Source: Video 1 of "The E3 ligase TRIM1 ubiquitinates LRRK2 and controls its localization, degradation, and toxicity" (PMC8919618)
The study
The authors look for binding partners of LRRK2, a large kinase mutated in familial Parkinson's disease, and test in cultured cells what one of them, the E3 ubiquitin ligase TRIM1, does to LRRK2.

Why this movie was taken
It accompanies the figure on where LRRK2 sits in living cells when different proteins are co-expressed. A cell transiently transfected with GFP-tagged full-length LRRK2 and mCherry-tagged TRIM1 is filmed live by confocal microscopy at 37°C. The cells in that figure are human lung H1299 cells; the movie caption does not repeat the cell line. There is one greyscale panel, labelled EGFP-LRRK2, so brightness reports LRRK2; the mCherry-TRIM1 channel is not shown. No drug treatment is mentioned. The printed clock runs from 0.2 to 39.7 s over 80 frames, about 0.5 s apart; playback is 15 frames per second. The length of the scale bar is not stated for the movie (10 µm in the related figure).

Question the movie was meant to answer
Where in the cell is LRRK2 when TRIM1 is co-expressed, and how does its distribution behave over time?

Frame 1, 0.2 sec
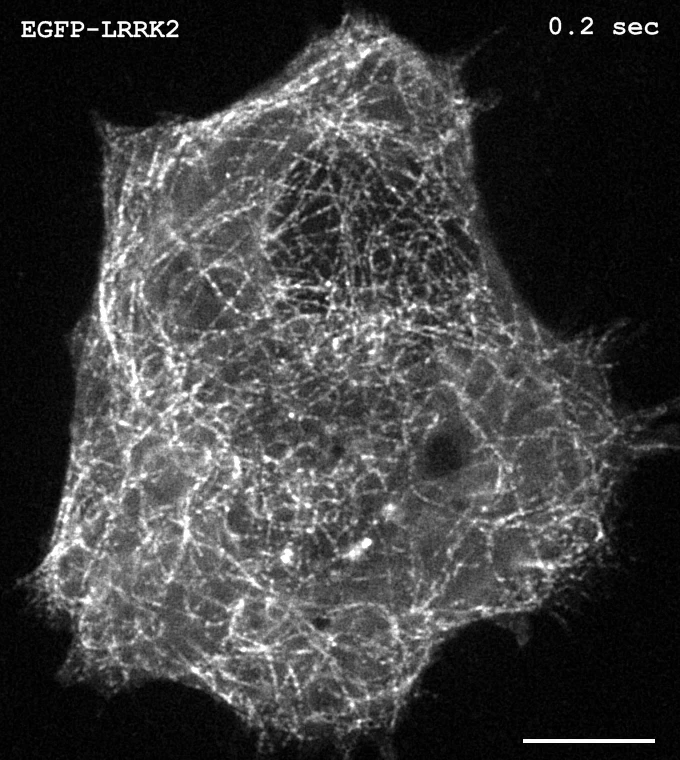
LRRK2 is a large, multidomain protein with both GTPase and kinase activity. It phosphorylates Rab GTPases on membranes, and in other work the overexpressed wild-type protein is mostly spread through the cytosol. Some Parkinson's mutants and certain kinase inhibitors shift it onto microtubules, but no drug is mentioned here. TRIM1 (MID2) is an E3 ligase known to associate with microtubules, so the experiment asks whether its presence changes where LRRK2 sits, and whether that arrangement holds over tens of seconds.

At the start, much of the LRRK2 is already on a cell-wide filament network. The filaments are long, curved and crossing, and they gather into bundles along the cell margins, which fits microtubules, although neither tubulin nor TRIM1 is shown. LRRK2 coats them unevenly, as beads and short stretches, so binding is probably clustered or patchy. A haze between filaments shows that a cytosolic pool remains. The large dim area in the upper part of the cell is probably the nucleus, excluding cytosolic LRRK2 while decorated filaments pass over or under it. A few brighter clumps deeper in the cell could be aggregates or LRRK2 on vesicles. A single frame cannot show whether LRRK2 is stably bound or exchanging, nor that TRIM1 caused this pattern.

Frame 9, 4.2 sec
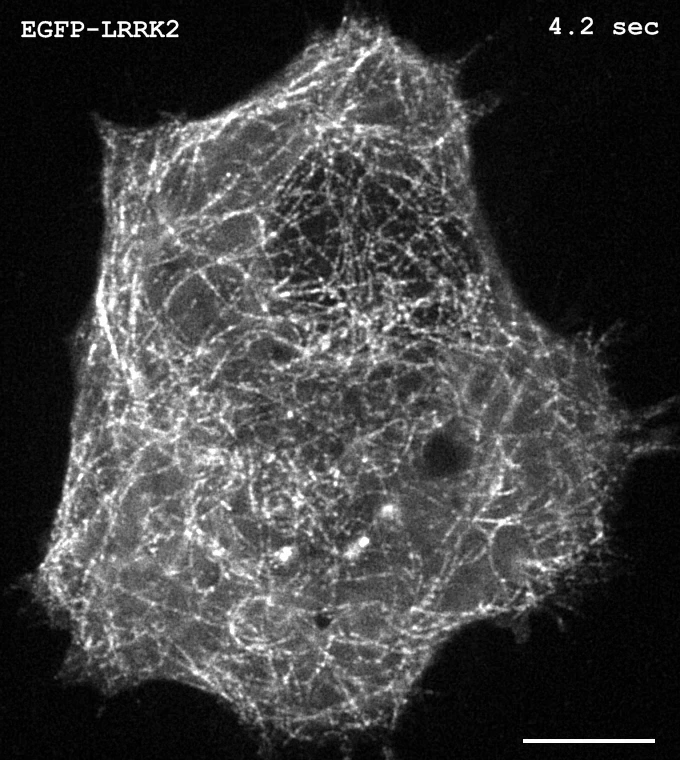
LRRK2 stays on the filament network while the network itself moves, so its filamentous distribution is not a rigid, frozen arrangement. Over four seconds, decorated filaments in the cytoplasm below the nucleus bend, shift sideways and change their crossings. A curved set becomes clear along the lower-left nuclear side, while a bright junction deeper in the cell holds for about three seconds and then loosens. The cell outline, the thick bundles along the left margin and the bright clumps barely move, which argues against whole-cell drift, though filaments slipping in and out of the focal plane could account for some changes.

If these are microtubules, motors and actomyosin forces probably slide and buckle them; polymer growth alone, typically a fraction of a micrometre per second, would probably be too slow for the larger rearrangements. LRRK2 seems to ride along, but beads cannot be followed well enough to exclude rapid unbinding and rebinding. The cytosolic haze persists, with no obvious net shift between pools.

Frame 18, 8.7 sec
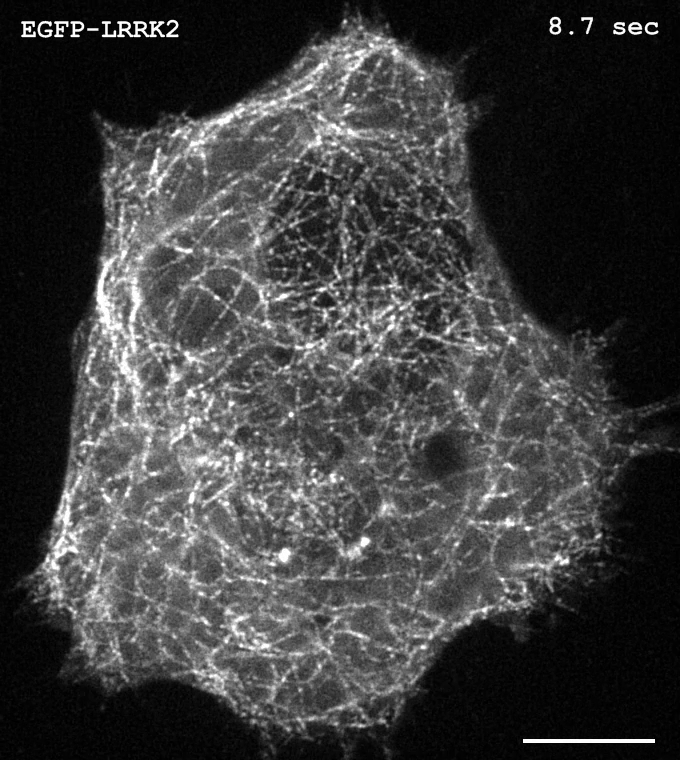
LRRK2 keeps its filamentous distribution while the network is remodelled around it, so the pattern persists even though individual filament paths do not. Beneath the lower-left edge of the nucleus, a decorated filament bends into a deeper wave over about two seconds, and that curve is no longer distinct by 8.7 s. Beside it, a rounded loop becomes better defined, crossed by straighter filaments. If these are microtubules, such waves fit compressive buckling, probably from motor or actomyosin forces, followed by relaxation or movement out of focus.

A small LRRK2 spot between the nucleus and the deeper clumps stays in place throughout, as do all three clumps, so local filament motion rather than cell drift explains the rearrangement. These structures may be anchored, or simply not carried by motors. The third clump, the one nearest the round LRRK2-excluding body, keeps its brightness until about 8 s and is only slightly dimmer at 8.7 s, so LRRK2 is not lost from it here. The cytosolic haze shows no clear change, but a steady balance could still hide rapid exchange.

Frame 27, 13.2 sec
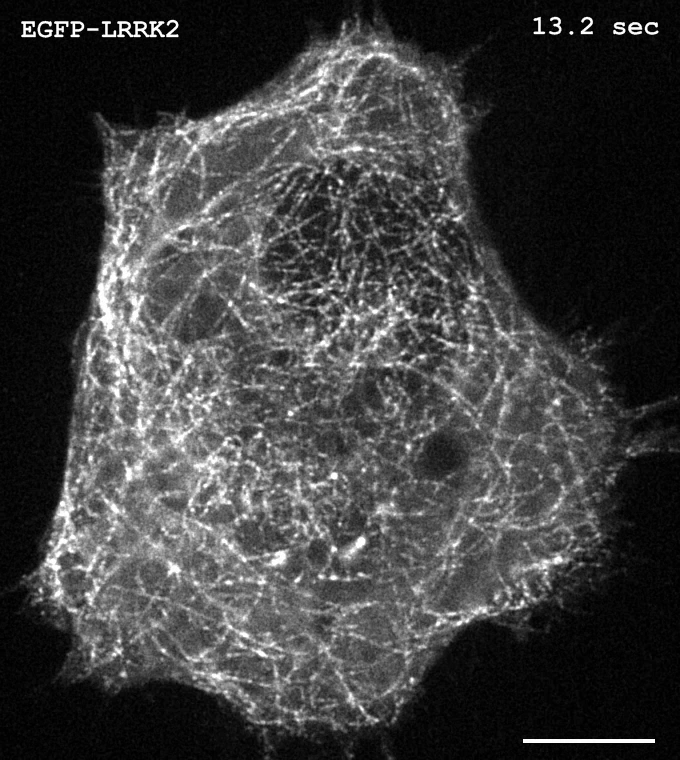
LRRK2 remains on the filaments as individual curves come undone, so its distribution is again steadier than the network carrying it. The rounded loop beside the nucleus is still closed at about 10 s but loses its outline within the next second or so. Straighter LRRK2-decorated filaments continue to cross the same area and change their angles and crossings. If these are microtubules, a bent one probably sprang straight as the force on it was released, or slid out of the focal plane. Depolymerization or local LRRK2 release would also erase the loop, but neighbouring filaments stay decorated, so a general loss of binding is unlikely.

The small LRRK2 spot below the nucleus again holds its position. Of the deeper clumps, the one nearer the left margin draws out from nearly round to about twice as long as wide from about 11 s, perhaps tugged or overlaid by a filament, while its neighbour keeps the head-and-tail shape it began with. The third, nearer the round LRRK2-excluding body, dims until about 12 s and is still visible at 13.2 s, perhaps passing through the focal plane. The cytosolic haze still shows no clear exchange with the filament pool.

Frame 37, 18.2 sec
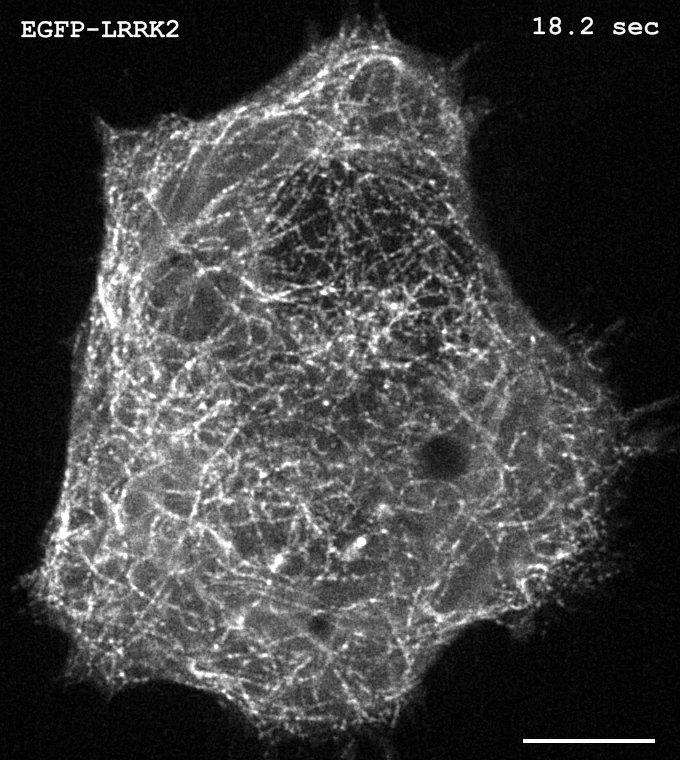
LRRK2 is again carried on filaments that take new shapes within seconds. Beside the lower-left edge of the nucleus, fairly straight filaments cross a LRRK2-poor patch at 13.2 s. By about 17 s, curved filaments bound it as a rounded loop, which is less distinct at 18.2 s. Loops thus form here as well as come undone, which fits repeated buckling and relaxation of microtubules under motor or actomyosin forces better than one-way network breakdown. Filaments entering focus could contribute. Farther from the nucleus, a straight decorated filament emerges by about 17 s and lasts to 18.2 s, so it is more than flicker.

The two deeper clumps keep nearly their places, so they are probably anchored or too large to be carried. The small spot below the nucleus dims where it stands from about 17 s, while a second spot, about a quarter of the scale bar away, sharpens out of a blurred halo from about 16 s. Both are visible together near 17 s, so this is probably two structures trading places in the focal plane rather than one spot travelling. Some filament changes nearby may therefore also be changes of depth. The cytosolic pool persists, with no clear net shift onto or off filaments.

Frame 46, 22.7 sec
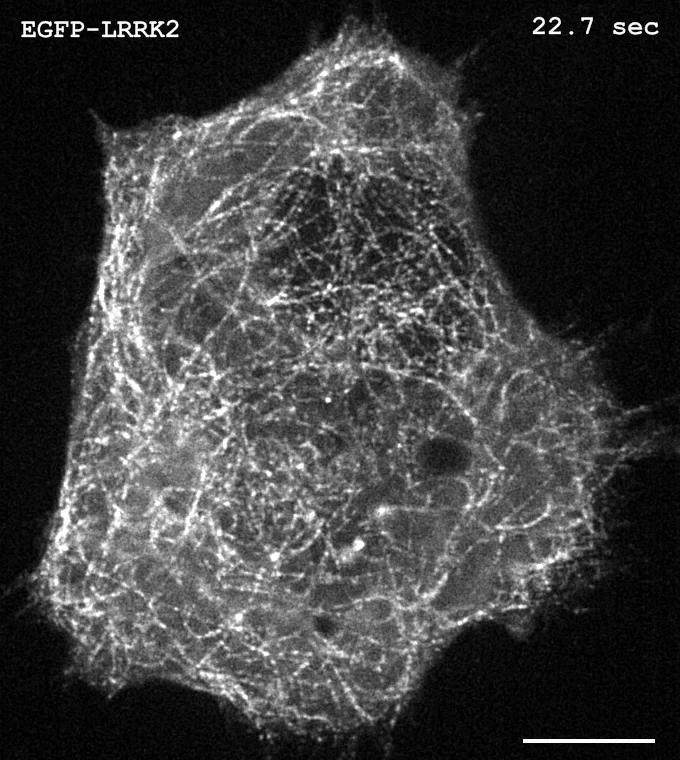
LRRK2 remains filament-bound while neighbouring parts of the network behave differently, some holding for seconds and others rearranging. Left of the deeper clumps, a short, straight decorated segment persists throughout, while the branch meeting it at a V-shaped junction loses definition by about 21 s. If these are microtubules, some stretches are probably anchored or bundled and others free to slide or bend. Beside the nucleus, straighter filaments now cross the former loop area.

Late in the interval, a long, smooth decorated arc becomes clear between the nucleus and a round, LRRK2-excluding body, probably a vacuole. Appearing over such a length within a second or two, it more likely bowed or slid into focus than polymerized and recruited LRRK2 anew.

The second small spot below the nucleus, the one that sharpened near 17 s, stays bright and nearly in place, while the first does not return to its old brightness. The deep clump nearest the straight segment shrinks and rounds up while the clump nearest the vacuole brightens again, probably as different depths come into focus. The cytosolic pool shows no clear net change.

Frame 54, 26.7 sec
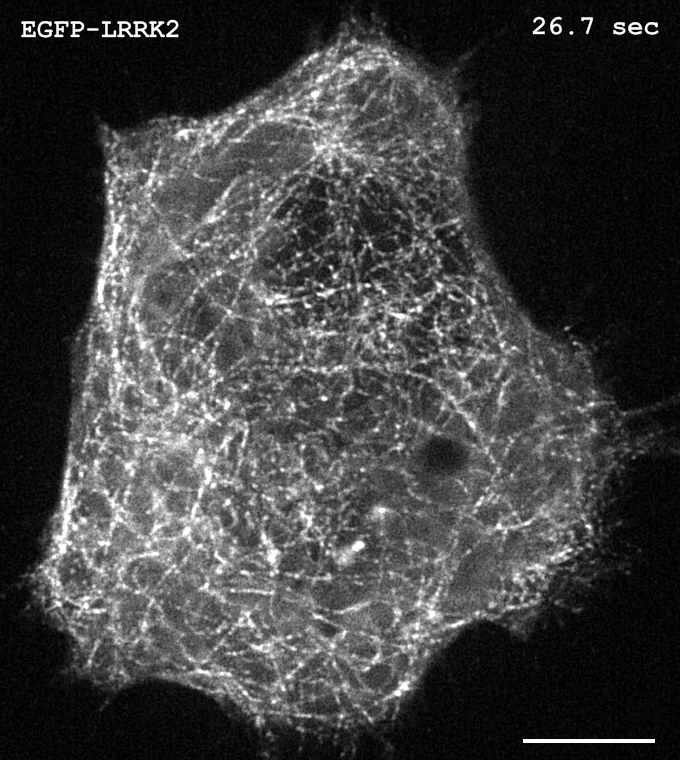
LRRK2 stays on filaments as some parts of the network bend or lose definition and others hold. Left of the deeper clumps, the straight decorated segment becomes one side of a rounded loop by about 24.7 s. The loop is less clear by 26.7 s, though the segment remains. If these are microtubules, this again suggests partly anchored stretches with freer neighbours that buckle and relax. The arc between nucleus and vacuole persists, so it was more than a brief passage through focus.

At the top of the nucleus, decorated filaments converge on a focus that looks brighter and more star-like by 26.7 s. It could be a microtubule-organizing centre, but no centrosome marker is shown, and overlapping filaments could look similar.

The clump nearest the straight segment holds its place, then draws out along a filament-like streak by about 26.2 s, perhaps tugged or overlaid by a filament. The bundles along the left margin look thinner, probably from splaying or defocus; LRRK2 release remains possible, but decoration persists elsewhere.

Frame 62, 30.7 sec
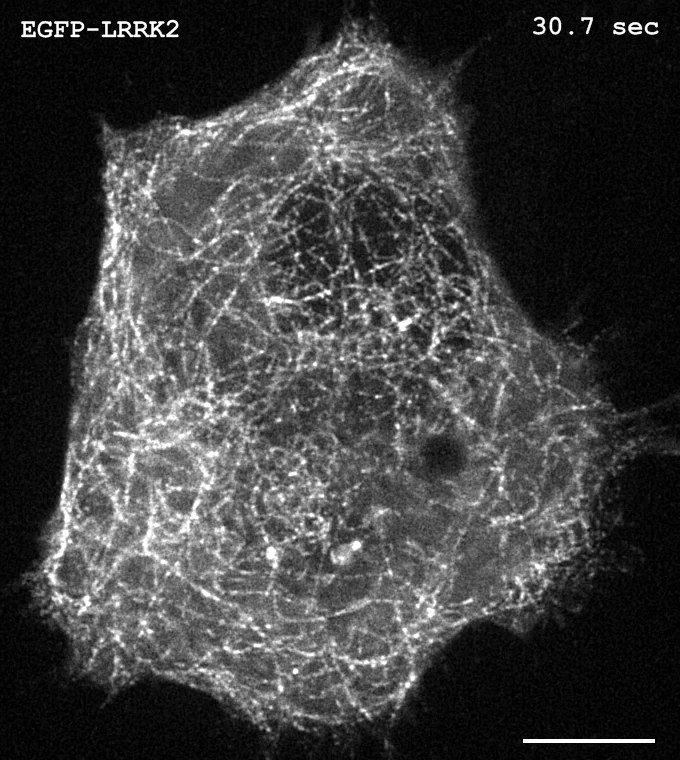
LRRK2 stays on the filaments as the network between the left margin and the deeper clumps redraws its paths. Decorated filaments there draw into a roughly transverse bundle by about 30 s. Beside it, a long filament is nearly straight at 29.2 s but wavy by 30.7 s, and a branch that had curved into a hook by 28.2 s becomes more upright. If these are microtubules, sliding and compressive buckling probably bring them together. Where the bundle forms, filaments stand out only slightly more, and LRRK2 brightness averaged over the area changes by only a few percent, so existing decorated filaments were probably rearranged. Any local recruitment would have to be small.

The arc between nucleus and vacuole holds to about 29 s, then shortens to a remnant near the vacuole, probably by bending or leaving focus. The focus above the nucleus keeps its place, as an organizing centre would, but its star shape is less distinct. The drawn-out deep clump is more compact again, so it was probably tugged or overlaid by a filament rather than carried away. The cytosolic haze persists, showing no wholesale shift of LRRK2 between pools.

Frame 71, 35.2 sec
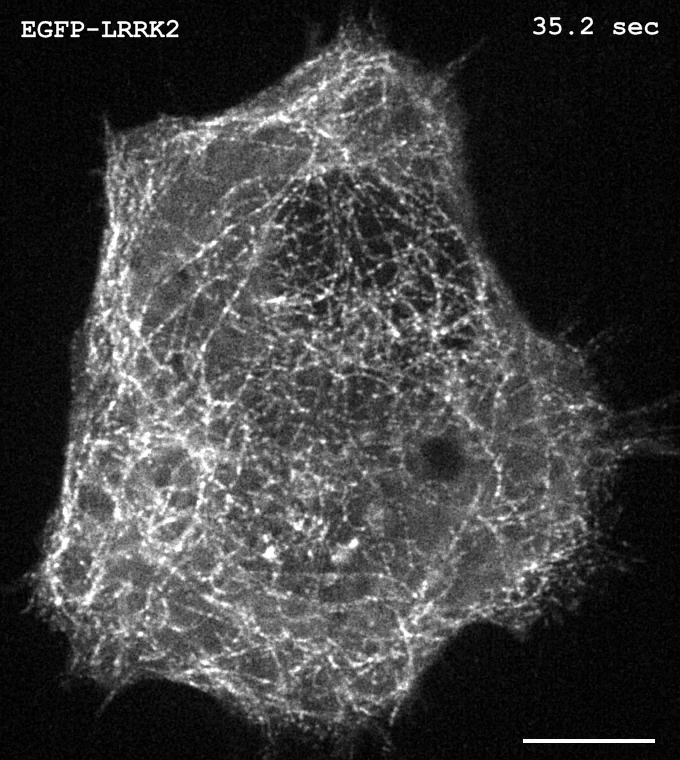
LRRK2 stays on the filaments as the transverse bundle left of the deeper clumps comes apart again. The bundle bows into an arch over a rounded, LRRK2-poor patch by about 32.2 s, then spreads into finer filaments that still border the patch at 35.2 s. LRRK2 signal across this part of the network stays nearly level, which fits splaying of already-decorated filaments better than release, though LRRK2 exchange or focal shifts could contribute. A decorated filament on the clump side of the patch persists, bending as its neighbours rearrange.

Left of the nucleus, looped and crossing filaments give way by about 33 s to longer, smoother ones sweeping down from the region of the focus above it. Others fan over the nucleus, which fits a microtubule-organizing centre there, although overlap remains possible. If these are microtubules, they probably straightened as compressive force eased, or slid into focus. The clump nearest the vacuole blurs into a faint patch by about 34 s, and the tail of its neighbour dims, while the clump nearest the mesh stays bright. Such a blur before loss suggests a change of depth, though shedding of LRRK2 is possible. The cytosolic haze shows no clear net change.

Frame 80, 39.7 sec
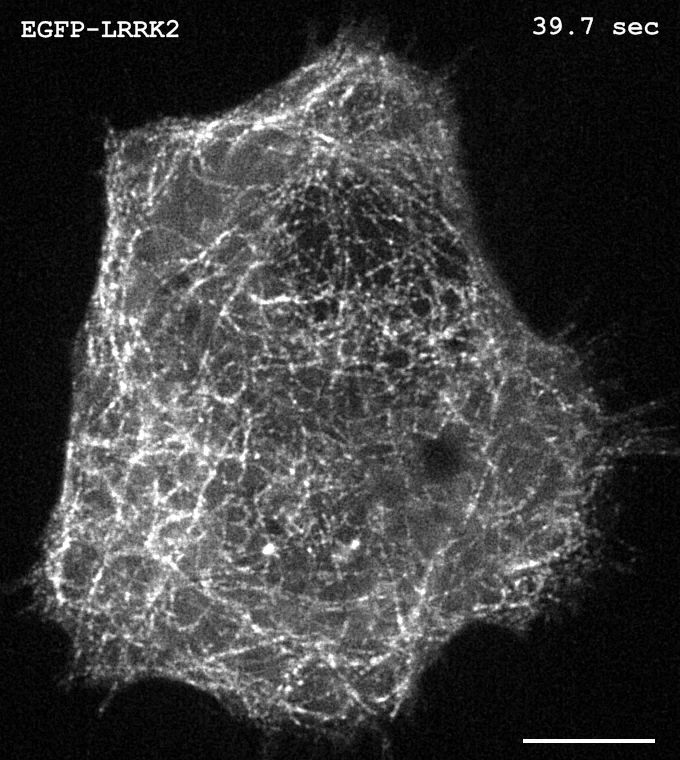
LRRK2 ends the movie as it began, on a cell-wide filament network with a cytosolic haze, while individual filaments keep changing course. Left of the deeper clumps, the arch over the LRRK2-poor patch gives way by about 38 s to straighter oblique and transverse filaments that form an angular mesh. The smooth filaments sweeping down beside the nucleus become broken and less distinct, so that straightening was also temporary. Below them, one curls into a U by about 36 s, loses that outline by about 37 s, and a similar curve is back by 38.7 s, which fits a filament bending in place or passing through focus. Beneath the nucleus, a short decorated streak becomes longer and brighter by about 38 s and persists, probably through bundling or rotation into focus, though local LRRK2 recruitment is possible. The two remaining deep clumps hold position, one dimming and shrinking, perhaps through defocus.

Over 40 seconds, then, LRRK2's association with filaments outlasts the shape of most of them: the filament pattern is about half as similar to itself after 3 to 4 s, while a few stretches last many seconds. If these are microtubules, this fits TRIM1 holding LRRK2 on them, directly or through a complex. Without a TRIM1 channel or a cell lacking TRIM1, this movie cannot show that TRIM1 is the cause, and photobleaching would be needed to measure LRRK2 exchange.

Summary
LRRK2 occupies two pools throughout: a cell-wide filament network, probably microtubules, and a cytosolic haze that the nucleus largely excludes. The balance between them holds steady, although balanced exchange would not show, and total LRRK2 cannot be followed because the movie's brightness was probably rescaled frame by frame. LRRK2 coats the filaments in beads and short stretches while they bend, shift and cross anew, probably pushed by motors and actomyosin. The filament pattern loses about half its self-similarity in 3 to 4 s, at a steady pace throughout. Beside the nucleus, a rounded loop sharpens by 8.7 s, opens between about 10 and 12 s, and a similar loop forms by about 17 s. A long arc appears between nucleus and vacuole-like body by 22.7 s and shrinks to a remnant by 30.7 s. Left of the deep clumps, decorated filaments draw into a transverse bundle at about 30 s, bow into an arch by 32.2 s, and become an angular mesh by 38 s, with little change in local LRRK2 signal. Filaments converge above the nucleus, perhaps on an organizing centre. The cell outline stays nearly in place and two deep clumps creep only about a tenth of the scale bar, so whole-cell drift does not explain the remodelling. Some structures probably moved through focus: below the nucleus one small spot fades as another sharpens near 17 s, and a third clump blurs away by about 34 s.

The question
The movie answers this partly. It clearly shows that, in this cell, much of the LRRK2 lies on filaments, with a remaining cytosolic pool, and that this pattern lasts about 40 s while individual filaments change shape. The 0.2, 22.7 and 39.7 s frames show the persistence, and 8.7 against 30.7 s shows the rearrangement. Microtubule identity is inferred from filament form and from TRIM1's known association with them through its COS domain [PMC6433704]. The movie cannot show that TRIM1 causes the pattern: TRIM1 is not shown, and no cell without it is filmed. Nor can it separate stable binding from rapid unbinding and rebinding.

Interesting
LRRK2-decorated filaments buckle and straighten repeatedly, as beside the nucleus from 8.7 to 18.2 s. The coating may leave microtubules flexible and open to motors. I am fairly sure of the bending, but not of its cause. Imaging tubulin with and without LRRK2 and TRIM1, then inhibiting myosin II, dynein or kinesin-1, would test this.

LRRK2 decoration looks beaded rather than continuous. LRRK2 or TRIM1 may assemble in clusters, or favour certain lattice regions; in purified systems, autoinhibited LRRK2 forms short, irregular filaments on microtubules [PMC12578439]. I am moderately sure of the patchiness, though noise and filament crossings exaggerate it. Super-resolution imaging with tubulin and TRIM1, plus photobleaching of single stretches, would test whether patches are real and how fast they exchange.

Two bright LRRK2 clumps stay close to their places while nearby filaments move, though they change shape and brightness, and a third nearer the vacuole lasts about 30 s before blurring away. They could be aggregates, or anchored lysosomes or other vesicles carrying LRRK2. I am fairly sure of the persistence, but not of their identity. LAMP1, phospho-Rab10 and aggregate markers, with z-stacks, would distinguish these.

